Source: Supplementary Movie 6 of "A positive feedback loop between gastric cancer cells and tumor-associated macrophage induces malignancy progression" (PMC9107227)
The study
The authors study signalling between human gastric cancer cells and macrophages, including how the chemokine CXCL8 (IL-8) acts on the cancer cells, using cultured cells, patient tissue and mice.

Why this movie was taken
It is part of a cell-motility test with a drug. Human gastric cancer cells (the study uses the lines HGC-27 and NUGC3; which one is shown here is not stated) were seeded on Matrigel-coated six-well plates and filmed by phase contrast, with no fluorescent marker. Three labelled panels: top left, Ctrl (control); top right, CXCL8 (recombinant human protein; 50 ng/ml in the paper's related migration test); bottom left, CXCL8 + Fludarabine (used as a STAT1 inhibitor, 50 µM). The bottom right is empty. By the methods, one image every 10 min for 48 h, which fits the 289 frames. No clock or scale bar is mentioned.

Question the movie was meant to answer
Does cell movement differ between control cells, cells given CXCL8, and cells given CXCL8 plus fludarabine?

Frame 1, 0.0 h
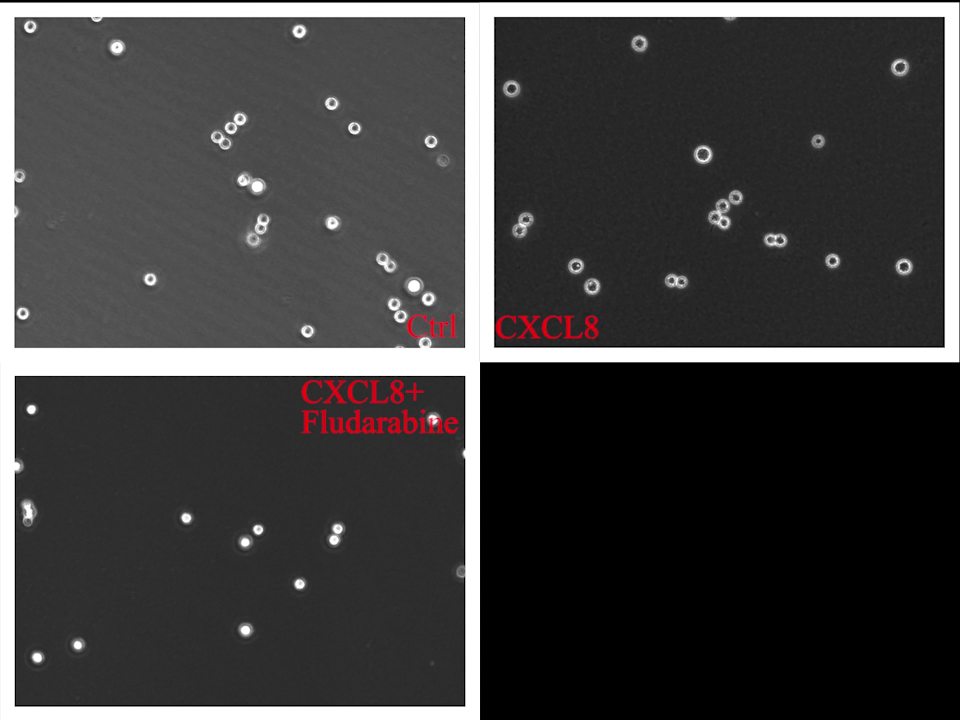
These are human gastric cancer cells newly seeded on Matrigel, a laminin- and collagen IV-rich basement membrane gel. To crawl, such cells must first grip the matrix through integrins, flatten, and push out actin-driven protrusions, while myosin contraction pulls the rear along. CXCL8, which macrophages can supply in tumours, is known to act through the G-protein-coupled receptors CXCR1 and CXCR2, which can feed into cytoskeletal and transcriptional programmes. The experiment asks whether added CXCL8 changes motility and whether fludarabine, used here to block STAT1, alters that response. Fludarabine is also a nucleoside analogue that inhibits DNA synthesis, so slower movement could partly reflect toxicity.

At the start, cells in all three conditions have yet to spread: nearly all are round and refractile, still thick enough to bend light strongly, with no clear lamellipodia or polarity. Most sit alone, in pairs or in short chains, probably from incomplete dissociation or settling together, so contacts are few and early migration should be mostly individual. A few faint control cells may be dying or out of focus. The solid-bright look of the fludarabine-treated cells, against rings in the CXCL8 group, probably reflects focal height and is not evidence of a drug effect. No motility difference can be judged yet.

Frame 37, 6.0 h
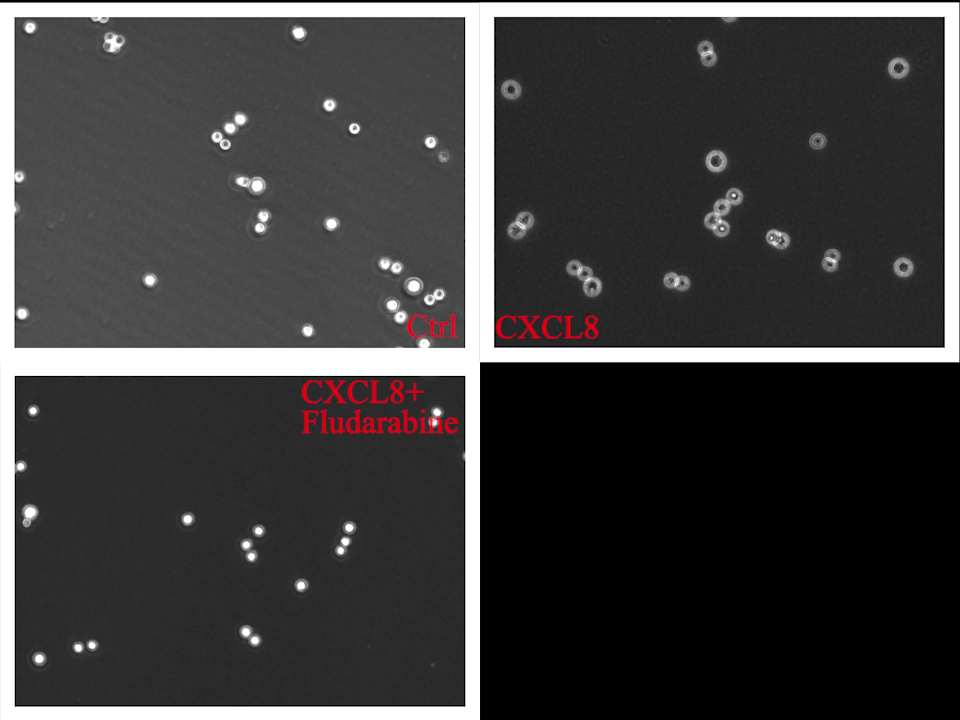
The cells are dividing more than migrating. Single round cells become pairs of smaller ones in all three conditions: at least five in CXCL8 + fludarabine, three with CXCL8 and one clear case in the control. One large control cell also turns into a cluster of about four between 5 and 6 h, perhaps a multipolar division. These counts are too small to rank growth. Division under fludarabine argues against an immediate block; cells already past S phase could still complete mitosis, so later toxicity remains possible.

Six hours on, cells remain round and refractile without visible lamellipodia, probably because adhesion to a compliant gel is weak. Most barely shift. One CXCL8 pair relocates mainly between 4 and 5 h, which could be crawling or passive displacement of a loosely held pair. A blurred control cell wanders off and is gone by 6 h, probably unattached. Daughters stay close, so some of the initial pairs may also have been recent sisters.

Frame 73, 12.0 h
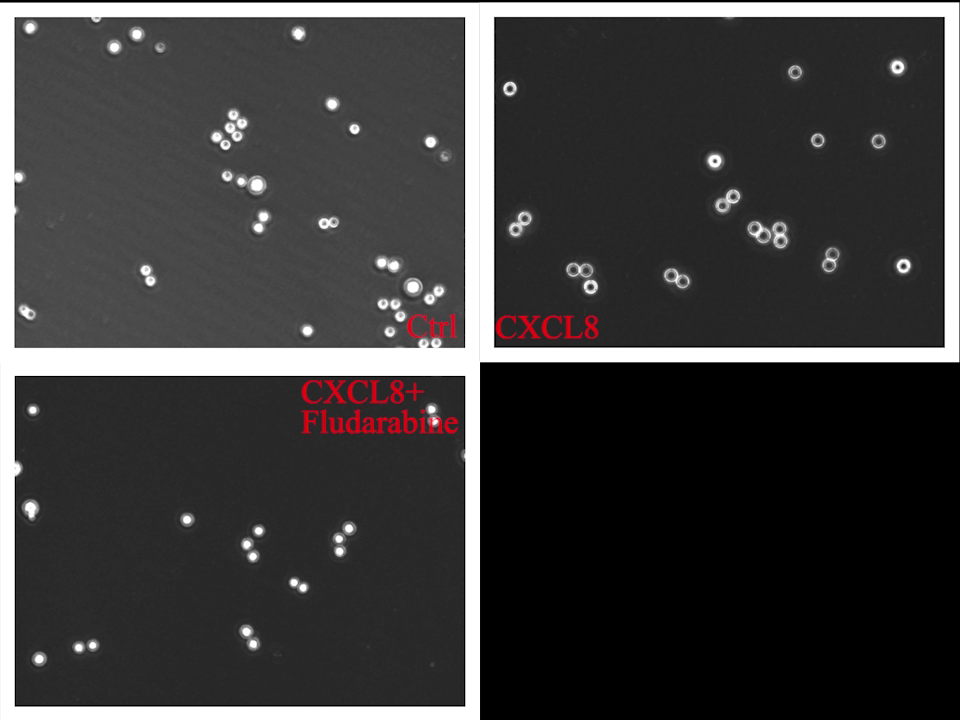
With CXCL8, a few cells now move several cell diameters, while most control and fludarabine-treated cells stay near their starting places. One CXCL8 pair separates by 9 h, and one partner travels past a stationary cell by 12 h. Another pair shifts as a unit, touches a neighbouring pair around 11 h, then moves partly away. Stationary neighbours argue against stage drift, but the movers remain round without visible lamellipodia. Weakly anchored, contractility-driven movement is possible, as is passive displacement, so these few cells do not establish a CXCL8 effect.

Control cells mainly proliferate, with at least six round cells splitting into smaller pairs. I see only one clear split under fludarabine, but many treated cells had divided recently, so cell-cycle timing could explain this.

One CXCL8 cell divides by 7 h, but its daughters become one bright body by 10 h, suggesting failed cytokinesis or stacking. Similarly, the control four-cell cluster becomes two bodies by 7 h, weakening my earlier suggestion of a completed multipolar division.

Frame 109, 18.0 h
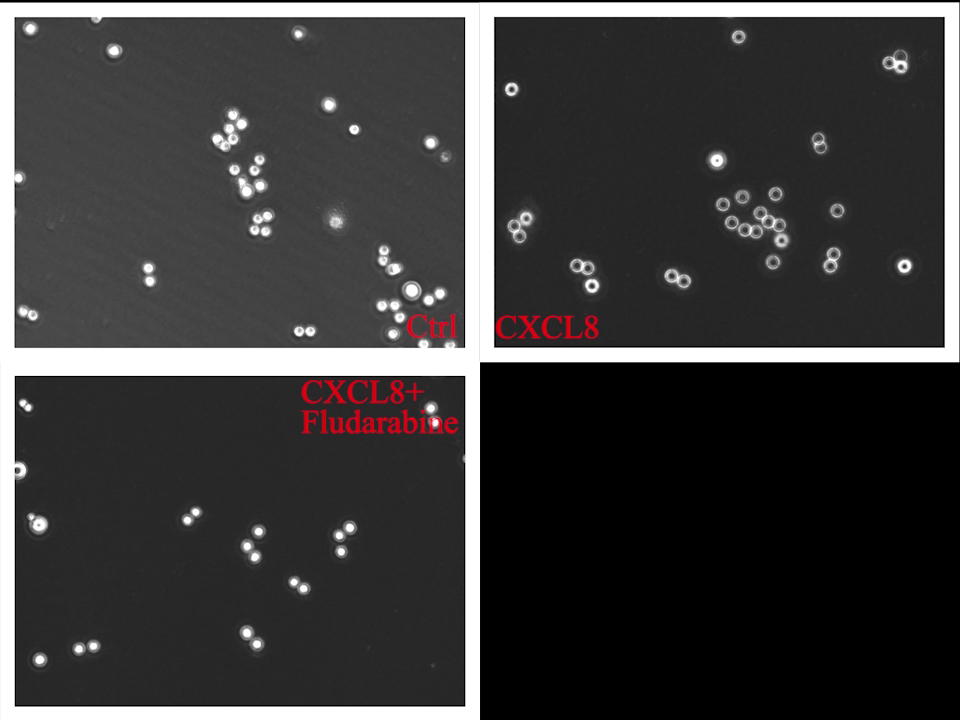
With CXCL8, the cells now both divide and disperse. Two groups near the centre add cells by division, then between 16 and 17 h their compact pairs loosen into a scattered cluster of about 11, which includes at least one arrival. The cells stay round without visible protrusions, so weak adhesion with contractility-driven shuffling or jostling is plausible. That arrival crosses from the left edge at several diameters per hour, and two others at first share its rightward and downward heading, which suggests drift of loosely held cells, though a common cue is possible.

Large cells divide abnormally. One CXCL8 cell becomes three similar bodies by 15.3 h, which are still three at 18 h, as expected of a tripolar mitosis that separates. A giant control cell breaks into several bodies from 15 h, but by 18 h part of this material is one large rounded cell again, which suggests incomplete cytokinesis or re-fusion.

Other control daughters stay packed, and one newly divided control pair disperses into a ragged, diffuse body by 14.5 h, probably dying. Under fludarabine, two cells divide, by 14 and 15.5 h, and most barely move, so early cell-cycle arrest is not complete, though slower toxicity is possible.

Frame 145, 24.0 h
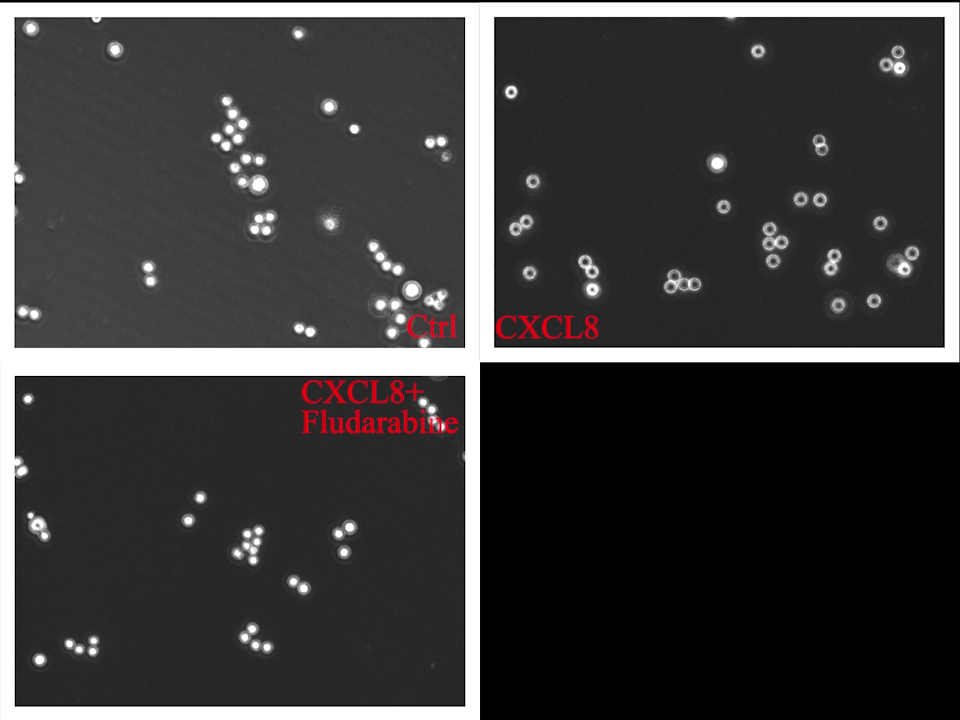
With CXCL8, the central cluster now breaks up. Its roughly 11 cells spread over several diameters, some to the lower right. The bias repeats the earlier rightward and downward heading and some movers go out of focus, so lifting and drift remain possible. On the left, a trio gains a fourth cell by 19 h and scatters both upward and downward, which a single steady flow would not explain. Yet another CXCL8 pair becomes four that stay packed.

Under fludarabine, a wave of division runs from 18.5 to 24 h. One pair born by 0.7 h divides at 22-22.5 h and another born by 2 h divides at 19.5-21 h, so these sisters completed a whole cycle of about 17-22 h, DNA replication included. That argues against strong block of DNA synthesis. The central trio grows to about seven, including one arrival, and daughters mostly stay together.

Division of large cells often fails. A giant fludarabine-treated cell becomes about four bodies at 21 h and one large ring with a smaller partner by 22.5 h. A giant control cell re-forms from two bodies by 20.5 h, and one CXCL8 cell becomes three bodies by 22.5 h. Control clusters add about four splits and stay compact; the ragged body persists, fitting death.

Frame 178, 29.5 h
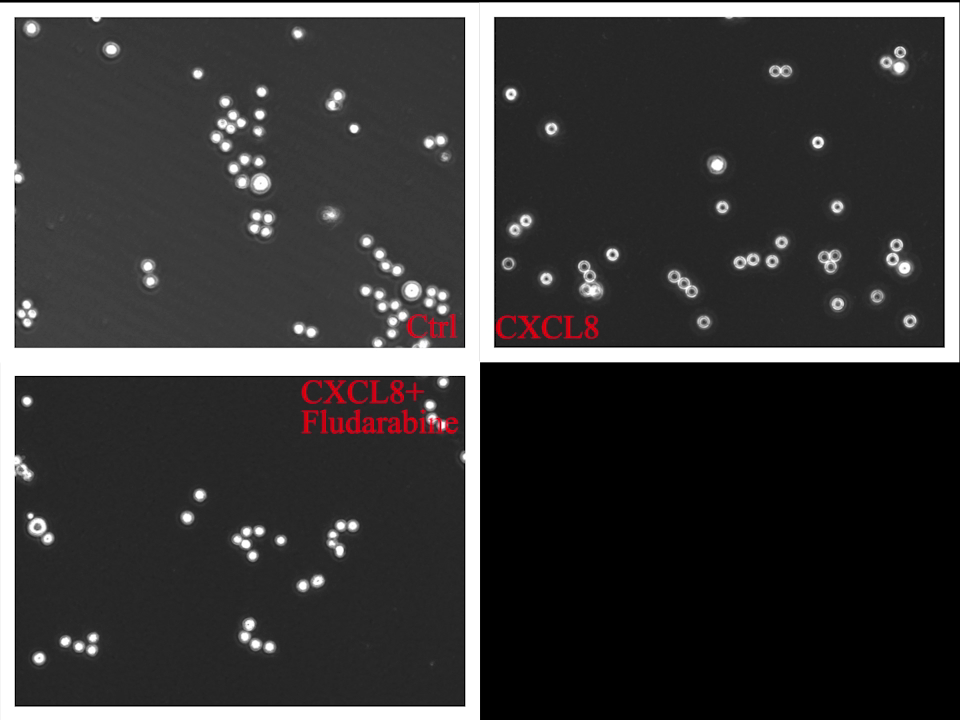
Control cells now disperse too, so scattering is no longer unique to CXCL8. After a round of division, their upper cluster loosens between about 27 and 29.5 h and several cells end up beyond its old border. A large control cell splits unequally into three bodies by 29 h, another likely tripolar mitosis, and a pair at the left edge becomes four.

With CXCL8, release after division is the clearest pattern. A pair becomes four by 26 h, probably by both dividing, and one cell then leaves. The four I called packed also shed one by 28.7 h. An isolated cell moves about four diameters mostly upward, against the earlier common heading, so simple flow cannot explain all the movement. It still lacks visible lamellipodia, leaving contractility or passive rolling possible.

Under fludarabine, one cell leaves the central group by 26.7 h. A trio becomes six as all three members divide between about 25 and 26.7 h, and the six stay together; most cells stay put. That fits weaker dispersal, though fewer cells and tighter contacts could contribute, and STAT1 activity is not measured here.

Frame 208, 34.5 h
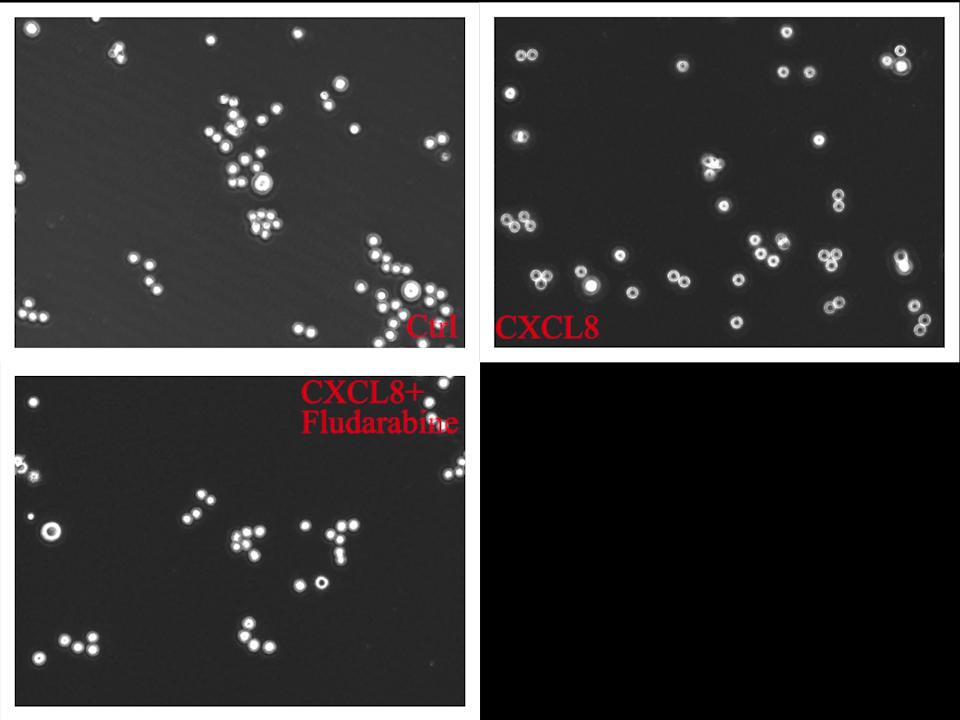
The cells keep multiplying in all three conditions, but large cells divide abnormally. A large control cell, one of the two bodies left by the earlier four-part split, becomes three by 32 h, and a large CXCL8 cell does so by 33.2 h after hours of staying round; both trios overlap again by 34.5 h. The unequal control trio from about 29 h instead separates, so some multipolar divisions do finish. The CXCL8 cell whose daughters re-merged at about 9.5 h divides again by 29.5 h, and by 32.7 h those daughters are once more one body, larger than before. Repeated failure of cytokinesis or re-fusion of sisters fits better than chance stacking. A giant fludarabine-treated cell also absorbs or fuses with its smaller partner by 30.8 h.

With CXCL8, one cell leaves a trio and moves three to four diameters rightward, the general direction of several others, so drift remains plausible. Another travels two to three diameters leftward, against that trend.

One control cell moves about three diameters, while a packed four grows to about seven and stays compact; the dead body disappears, probably detached. Under fludarabine, two neighbours divide within about an hour and one cell moves over two diameters, but most stay put.

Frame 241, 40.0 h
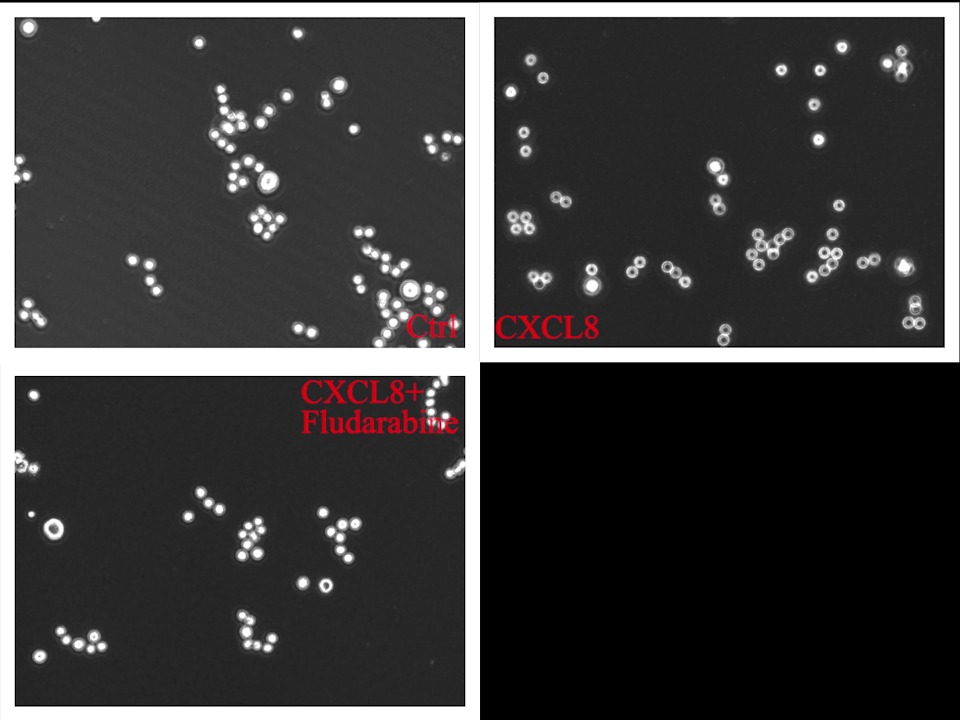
With CXCL8, the cells now gather as well as disperse. One isolated cell travels five to six diameters rightward to join a group, and another covers about six before meeting a cell near the bottom edge. A third jumps nearly six diameters in little over an hour, pauses for almost three hours, then moves again. Such stop-and-go movement suggests weak, intermittent anchorage. The shared rightward bias keeps drift plausible, although one pair moves upward as well as rightward. With no visible lamellipodia, crawling remains unproven.

The suspected tripolar divisions now partly reverse in both conditions. The control trio becomes one large body with a small partner by 35 h, then leaves the field at the top by about 38 h. The CXCL8 trio likewise becomes one large body and one small by 36.3 h and remains so at 40 h. This favours incomplete cytokinesis or sister fusion over brief restacking, but nuclei are not resolved. A daughter of the earlier CXCL8 tripolar division, grown large again, splits into about four bodies by 37.8 h.

Under fludarabine, one group of four grows to about six and another to about seven, mainly after 37 h, while most cells stay local. Control cells also divide and mostly stay clustered.

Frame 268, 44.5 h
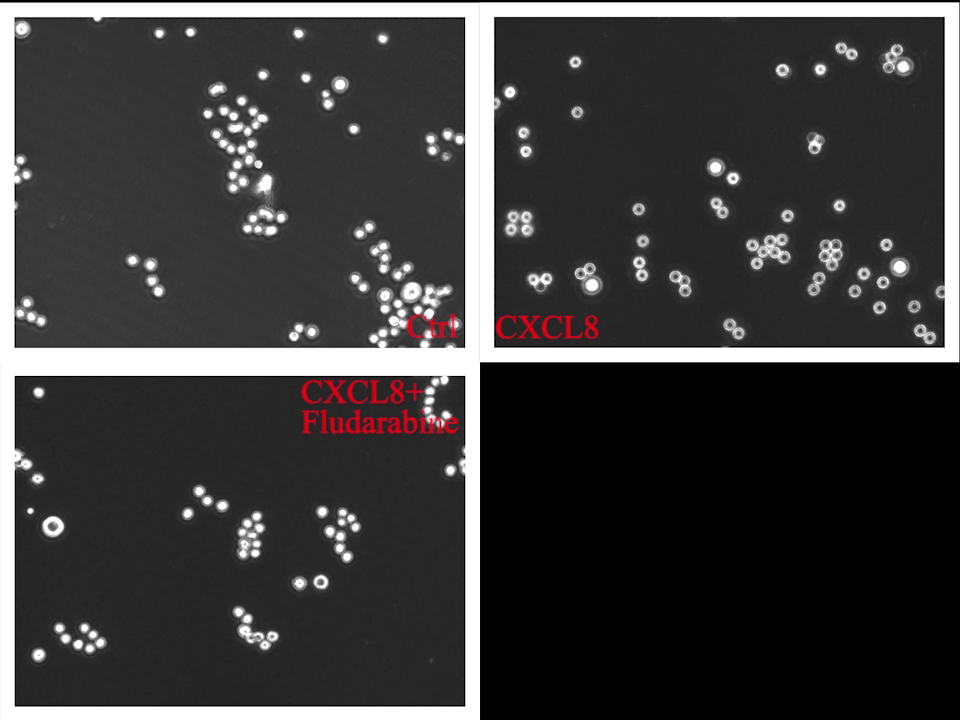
With CXCL8, the cells divide, detach from their sisters and regroup. One left-hand pair parts by 41.5 h; both partners travel about six diameters rightward, one settling beside another pair by 42.2 h and the other arriving near it by 44.5 h. Another cell covers about ten diameters before leaving at the right edge. Drift is still plausible, yet a packed four and a nearby pair hold still, so anchorage clearly varies between cells.

Large CXCL8 cells keep attempting division. One becomes about four bodies at 40.3 h, then one large cell plus small ones by 42 h. The four bodies that formed from another near 38 h are a single large cell by 41.5 h, which fits failed cytokinesis. A third, bright and rounded, becomes about three overlapping bodies by 43 h.

Control cells also disperse after dividing: near the top, two cells each yield a pair by 41.5 h, whose members end roughly three to four diameters apart. A giant control cell, one that split and re-formed earlier, turns grainy at 42 h, shrinks, and is ragged by 44.5 h, probably dying after failed mitoses.

Under fludarabine, three groups gain one or two cells each while staying compact, again separating proliferation from displacement.

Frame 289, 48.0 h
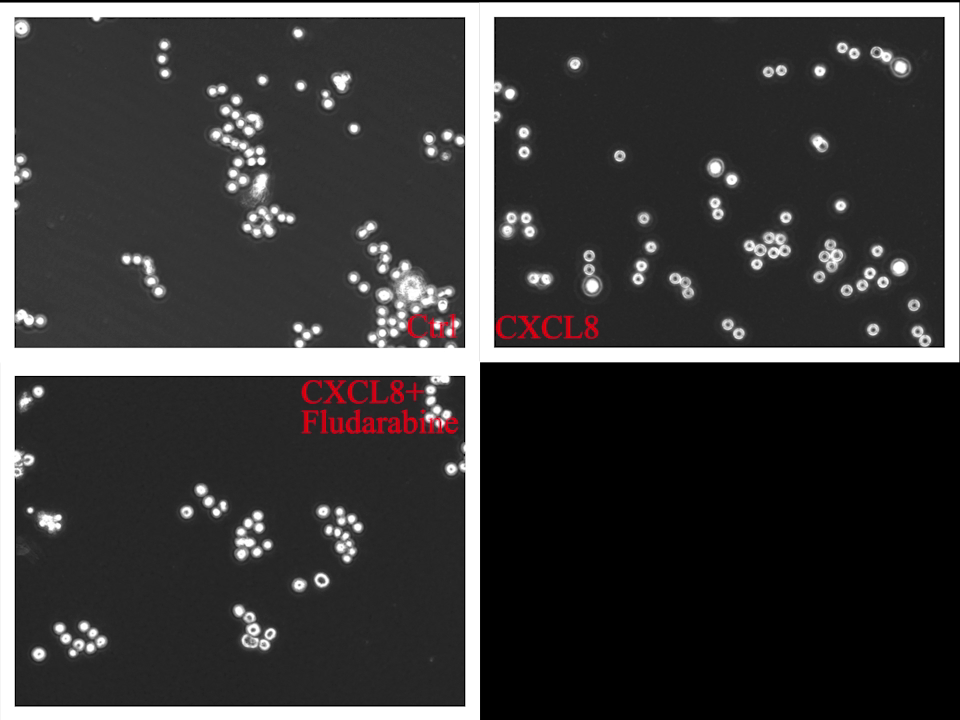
In control and fludarabine-treated cultures alike, oversized cells now die. A second giant control cell turns ragged by 46.3 h and diffuse by 48 h. The giant fludarabine-treated cell, which had re-formed after its own failed division, turns grainy at 46 h, blebs, and shrinks to a lobed body by 47 h. Both fit death after failed mitosis or polyploidy, though neither nuclei nor death markers are visible. Another large control cell, itself the largest product of an unequal three-way split, becomes about three overlapping bodies between 47.3 and 48 h. The latest CXCL8 trio is two bodies by 45.7 h, so its division may also have partly reversed.

With CXCL8, one isolated cell jumps three to four diameters rightward by 45.7 h, pauses, then moves over two downward by 48 h. Other cells and the packed four barely shift, and one cell near the top divides.

Under fludarabine, the right-hand group gains two or three cells yet stays compact. Over the whole 48 h, about 16% of six-hour displacements with CXCL8 exceed two diameters, against 1-2% in control and fludarabine, but 28 of those 30 run rightward and the cells never visibly spread. Shared drift is therefore a strong alternative, and active migration and STAT1 dependence remain unproven.

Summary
Human gastric cancer cells on Matrigel would normally need integrin grip, actin protrusion and myosin contraction to crawl. Here they stay round and refractile for 48 h in all three conditions, without visible lamellipodia, so their hold on the gel is probably weak. In companion movies, other cells, apparently the second line, do spread with clear protrusions by 48 h. Proliferation dominates: round cells split into smaller pairs by 6 h, and cell numbers rise roughly threefold or more in every condition.

The conditions differ more in what happens after division. With CXCL8, some cells travel several diameters by 12 h, a central cluster loosens at 16–17 h and disperses by 24 h, and cells later leave sisters and join other groups. Control daughters mostly pack into clusters, although some scatter from about 27 h. Under CXCL8 plus fludarabine, groups enlarge but stay largely local. Oversized cells split into three or more bodies from 5–6 h onward; many of these bodies re-merge within hours, and several giants become ragged and probably die between 42 and 48 h.

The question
Partly. Long displacements are commoner with CXCL8: about 16% of six-hour displacements exceed two cell diameters, against 1–2% in control and in CXCL8 plus fludarabine. The 12, 29.5 and 40 h frames show this best. But 28 of the 30 long CXCL8 displacements run rightward, which suggests drift of loosely held cells, although upward, leftward and stop-and-go movements argue against one steady flow. In two companion movies of similar round cells, CXCL8 gave only 3–5%, no more than the receptor-blocked or receptor-silenced fields (3–5%), with controls at 1–2%. Each condition has one field, starting density differs, and cells are not independent. STAT1 activity is not measured and fludarabine alone is absent, so active migration and STAT1 dependence remain open.

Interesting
First, fludarabine-treated cells keep dividing to 48 h. Two sister pairs born by 0.7 and 2 h divide again at 19.5–22.5 h, so they completed a whole cycle. The drug must be phosphorylated, a step limited by deoxycytidine kinase, before its triphosphate can block DNA synthesis (PMC13226552), so these cells may activate little of it. The division is clear; the cause is a guess. EdU labelling, intracellular fludarabine triphosphate and phospho-STAT1 would test this.

Second, giant cells in all conditions split into three or four bodies that often return to one large cell, sometimes repeatedly: one CXCL8 cell's daughters re-merge at 9.5 h and again at 32.7 h. Failed cytokinesis or sister fusion would make polyploid cells prone to the next multipolar division, as reported in heat-stressed gastric cancer cells (PMC6721694). The splitting and re-merging are fairly certain, the mechanism is not. H2B and tubulin reporters with a membrane marker would separate regression from fusion or stacking.

Third, CXCL8-treated sisters often separate after division, while a packed four stays together. CXCL8 may weaken cell or matrix adhesion, or this field may simply drift more; my confidence is low. Tracking sister distances across replicate fields with drifting beads, plus CXCR1/2 blockade and detachment assays, would test this.

